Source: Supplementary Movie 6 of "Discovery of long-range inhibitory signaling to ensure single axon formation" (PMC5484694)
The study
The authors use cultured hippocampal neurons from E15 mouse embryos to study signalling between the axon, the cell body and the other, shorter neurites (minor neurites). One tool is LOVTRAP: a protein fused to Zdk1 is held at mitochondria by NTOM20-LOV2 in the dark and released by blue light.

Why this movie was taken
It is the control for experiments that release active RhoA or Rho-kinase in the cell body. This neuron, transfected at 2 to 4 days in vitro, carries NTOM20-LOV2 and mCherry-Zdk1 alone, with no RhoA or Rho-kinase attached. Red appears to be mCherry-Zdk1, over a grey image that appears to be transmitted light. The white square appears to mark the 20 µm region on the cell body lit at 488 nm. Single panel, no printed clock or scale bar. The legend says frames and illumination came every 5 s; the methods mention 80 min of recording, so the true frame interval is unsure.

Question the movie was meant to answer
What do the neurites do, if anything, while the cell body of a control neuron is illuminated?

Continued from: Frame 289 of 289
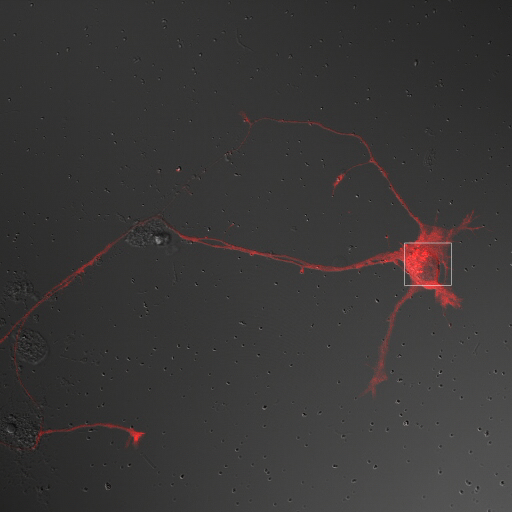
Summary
The polarised neuron explores with growth cones in which actin assembly, probably opposed by retrograde flow and myosin pulling, repeatedly builds and removes veils and filopodia. At 5 s per frame the movie lasts 24 min; if it spans the 80 min in the methods, multiply times by about 3.3.

The longest minor neurite rounded up by frame 79 (6.5 min), gained about 4 µm by 92 (7.6 min), gave most back by 107 (8.8 min), regained it by 114 (9.4 min) and ended near its starting length. The upper one splayed and extended fingers, ending slightly short. The arms below the soma exchanged veils for filaments; one filament dimmed around frames 188 to 202 (15.6 to 16.8 min) and again at the end, but stayed faintly visible at its full length. At the axon's base, one thin side process persisted, thickening at frames 79 to 110, 167 to 175 and 214 to 223 and thinning between. Swellings ran along the second long neurite in both directions. Main shafts persisted, while the distant and side-branch cones cycled throughout; a faint process links the distant cone to the axon. Slow focus drift ended with a refocus at frame 211. Somatic mCherry-Zdk1 softened with the drift and sharpened again, and the nucleus never brightened lastingly.

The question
The control neuron's minor neurites keep reshaping, advancing and retreating independently, without coordinated or sustained retraction. The longest keeps its reach across frames 1, 174, 225 and 289, with the clearest retreat, advance and recovery between 79 and 114. The arms below the soma look stubby at 289, but a faint filament still marks their former extent, as it did around 188 to 202, so they lost bulk more than reach.

The answer is therefore partial. It is clear for coordinated retraction in this neuron. It cannot exclude subtler effects of light: no unlit baseline is identified, only one cell is shown, and Zdk1 release is not evident. Comparison with RhoA or Rho-kinase release lies outside this movie.

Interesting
First, protrusions on the probable axon restart where a thin core survives: the filament at its base (frames 79, 174, 220, 251) and the stub midway along it (frames 88, 164, 223, 258). An actin bundle held by adhesion may act as a scaffold that refills. I am confident that the base filament persists; its content is a guess. The midway stub almost vanished near 154. Imaging F-actin, Arp2/3 and mitochondria together would test it.

Second, swellings on the second long neurite creep outward near the soma (frames 94 to 130), but beyond the branch many slide inward (1 to 27, 110 to 128, 185 to 210) and some outward (50 to 73, 180 to 190). One on the longest minor neurite moves outward from 188 to 224. Published hippocampal waves travel mainly outward (PMC5741660); inward ones from growth cones were rare in control cells but common when Arp2/3 was inhibited at the soma (PMC13538037). The movements are clear; that they are actin waves, rather than cytoplasm sliding in the shaft, is moderate to low confidence. LifeAct beside a volume marker, with known frame times, would decide.

Third, the second long neurite's faint far end runs toward the probable axon beside an unlabelled cell. It could be a competing axon, or a neurite following its own axon or that cell. Approach is visible; contact and identity are not. Tau1, MAP2 and ankyrin-G staining, with sparse labelling and high-resolution imaging, would help.

